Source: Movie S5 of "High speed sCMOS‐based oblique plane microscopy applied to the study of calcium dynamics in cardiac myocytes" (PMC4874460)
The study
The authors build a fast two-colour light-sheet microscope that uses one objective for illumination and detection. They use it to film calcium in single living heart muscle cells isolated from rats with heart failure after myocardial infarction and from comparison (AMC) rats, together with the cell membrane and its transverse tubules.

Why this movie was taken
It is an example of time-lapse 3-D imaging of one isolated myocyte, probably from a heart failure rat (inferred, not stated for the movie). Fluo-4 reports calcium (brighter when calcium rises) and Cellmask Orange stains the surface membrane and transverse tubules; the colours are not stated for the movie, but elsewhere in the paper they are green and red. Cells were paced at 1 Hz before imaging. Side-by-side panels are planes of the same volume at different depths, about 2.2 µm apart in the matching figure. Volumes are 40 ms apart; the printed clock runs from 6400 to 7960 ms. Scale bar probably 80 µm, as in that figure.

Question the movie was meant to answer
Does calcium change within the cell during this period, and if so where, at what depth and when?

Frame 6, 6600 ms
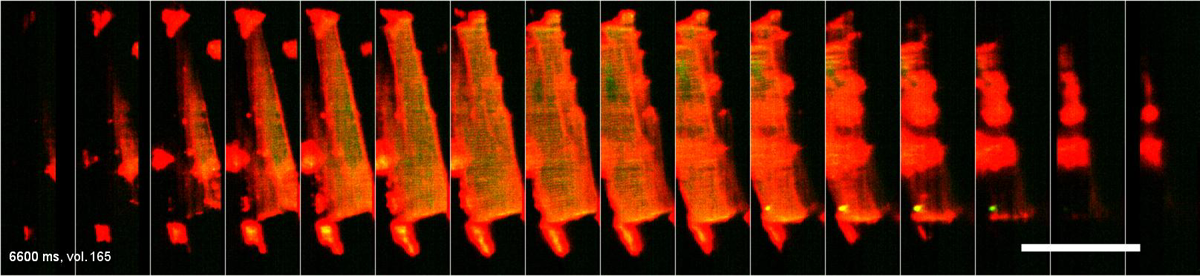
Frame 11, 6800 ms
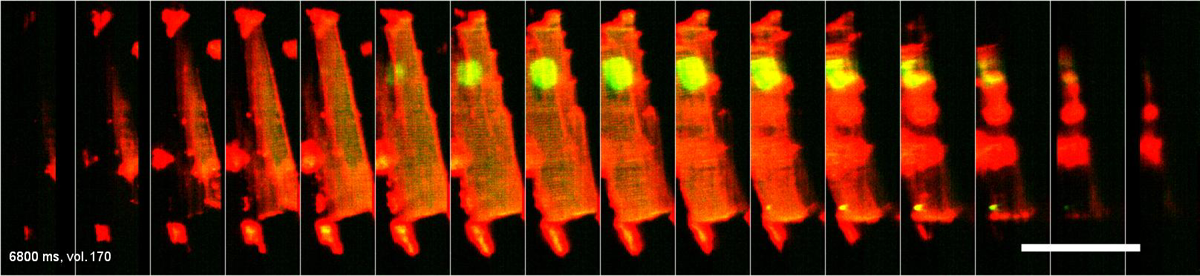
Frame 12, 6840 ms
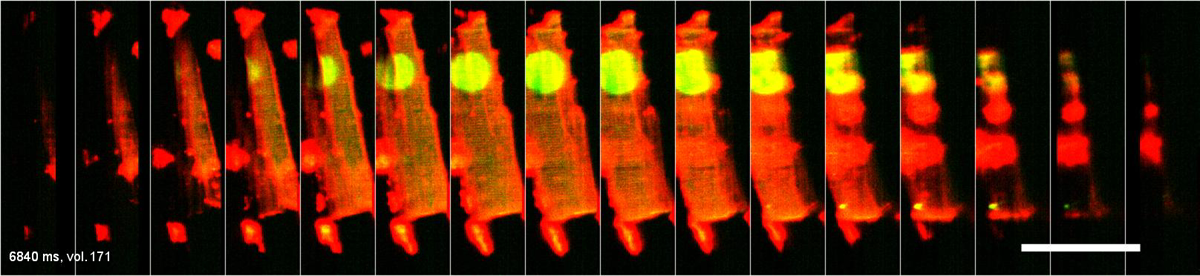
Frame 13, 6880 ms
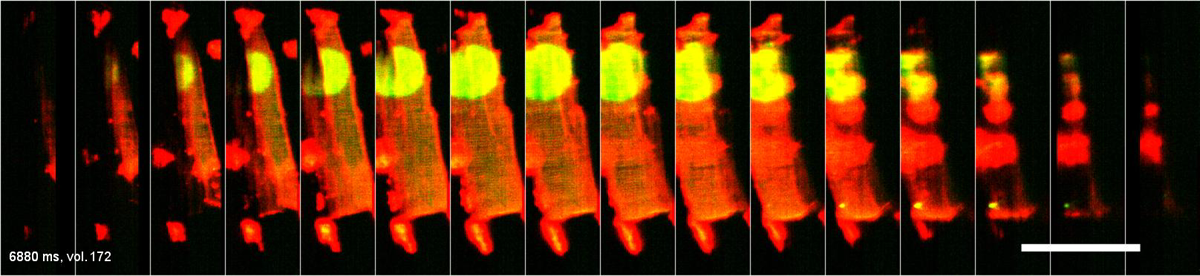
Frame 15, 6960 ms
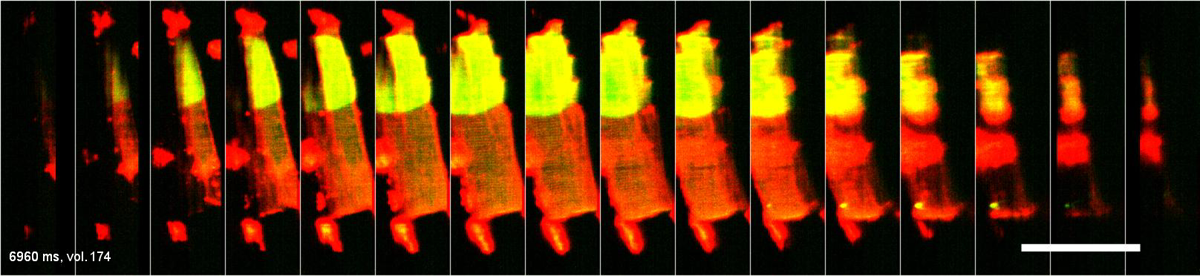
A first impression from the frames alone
The focus lingers for about 80 ms, seems to shift to shallower planes, then expands. Seen: from 6640 to 6720 ms the focus remains only a few micrometres wide, and by 6800 ms it is about 20 µm wide. At 6680 ms it is clearest in deeper planes, while at 6720 ms the brightest planes are about one or two shallower, with little axial shift. Inference: release may creep from cluster to cluster across the depth until a critical volume has fired, after which propagation is self-sustaining. A 2-D line scan would miss this depth step. The focus lies near the cropped side of these panels, so part of it may be out of view.

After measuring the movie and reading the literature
Heart-cell calcium wave follows a failed local release
In the one calcium wave filmed here, a small release flared and faded about 6 micrometres from the place where the successful release began, which then grew steadily but one-sidedly; a separate step in depth is not established.

How does a spontaneous calcium wave ignite: does release linger, step through depth and then explode? There is one wave in one cell, and no other movie, so every claim here counts 1 of 1. Causation could not be tested.

The focus is real and far above noise, but the sequence differs from the first description. Release begins earlier. By 6560 ms a site near the crop edge reaches ΔF/F0 1.33, then fades to 0.46 by 6640 ms. At 6640 ms a second site about 6 µm along the cell fires, and the wave grows from there. The 'lingering' spot is thus a faded release followed by a successful one. Control sparks lose half or more of their signal within one volume, so sustained growth means new release.

Did the first prime the second? It was the largest pre-wave event, but sparks are frequent here: one would fall within 10 µm and 200 ms by chance in roughly 12-37% of cases. Priming is therefore inference.

After 6640 ms there is no pause. Where both sides are in view, width grows 6.0, 10.7, 16.7 µm and length 4.7, 8.7, 16.0 µm over 6680-6760 ms, near 70 µm/s per side, about half of the mature front's 143 µm/s. So the first reader's slow-then-fast idea survives in a weak form; his refutation, full speed from 6640 ms, is not met. The right edge alone moves at about 120 µm/s because growth is one-sided. A two-sided check did not support my own first reading, that the wave runs across the cell first.

The depth step is not established. The centroid moves 1.6 µm from 6640 to 6720 ms, under one plane and under the 2.3 µm resolution, while moving 5.6 µm sideways. The active region widens to both sides in depth, and the higher planes keep rising. The blob is tilted in x-z, as control sparks can be. Slice timing is under 1 ms per plane. A fixed centroid is not found either, so a small real shift is not excluded. The crop may hide the true origin.

The paper prints the growing spot in Fig. 4D and the foot before the upstroke in S6, but the text only says the origin was located by hand. Macrosparks as wave-initiation sites, perhaps aborted waves, are reported in PMC8706945; several sparks start modelled waves in PMC5932313. What remains is one volumetric example of a known process.

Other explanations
1) Release begins outside the cropped field and spreads in, about 25-30%. For: brightest pixels at x 0-3 px at 6640; cell tissue runs to the panel edge in z7-12; right edge moves at constant speed. Against: at 6680-6720 the ΔF>100 region in z9 lies inside the view, left edge x 3.
2) Cluster-to-cluster creep through depth to a critical volume (first reader), about 12%. For: 1.6 µm centroid shift beyond random noise; early growth slower than the mature front; fixed centroid, his refutation, is not met. Against: less than one plane and below 2.3 µm resolution; both depth limits expand; transverse shift 3.5 times larger; blob tilted in x-z (-0.75 to -1.9 px per plane; control sparks -0.2 to -1.5); a control spark's centroid moved 4.85 to 4.30 planes, though ±0.62 when faded.
3) A and B are unrelated sparks and B alone starts the wave, about 35-40%. For: the chance estimate above. Against: size and duration of A; raised background at B (0.3) before it fires.
4) Transverse-first firing along Z-lines. I favoured this at first; the two-sided measurement does not support it: width/length about 1.2-1.3 at 6680-6720 in z9, 1.0 at 6760; in z7 length exceeds width throughout. About 10%.
5) Slice timing: stage about 2.85 µm/ms (S1), under 1 ms per plane and the same every volume; below 3%.
6) Saturation and lower resting signal in high planes: raw 255 first reached at 6720 ms. Cannot explain 6640-6680; may add to the later depth shift.

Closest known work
PMC8706945 (opened in passages), nearest: a rat ventricular model which reports that in experiments by Cheng and co-workers macrosparks were the sites of wave initiation (65%) and may be aborted waves between release sites. Same: local multi-site release, then a wave. Different: model and earlier imaging; no volumetric record. Its expectation that sites on the same Z-line fire first is not confirmed here.
PMC5932313 (opened in passages): 2-D model using several neighbouring sparks to start a wave; cites 40-110 µm/s, models about 96.
PMC9687412 (opened in passages): review, sparks to spark clusters to mini-waves to waves as a critical transition.
PMC4874460 (source, opened): same wave, origin marked by hand.
PMC9970973, PMC9971815 (search openings only): light-sheet calcium imaging of myocytes.
Left as new: one volumetric example, no new principle.

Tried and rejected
Transverse-first spread at full wave speed: my first reading from the right edge alone, rejected after measuring both sides. Precursor as a significant cause: chance estimate 12-37%, not rejected by the data. The spark census is rough: small detections are unreliable (negative excursions, without size filter, 3-6 per volume at threshold 20), and volumes after 7800 ms were unusable because the wave's tail remained. ΔF/F0 centroids after 6760 ms: dominated by dim cell borders. Half-maximum and fixed-threshold volumes agree on growth, but low thresholds merge A with B. Original Cheng 1996 and Nivala 2012 papers not retrieved in ten searches.

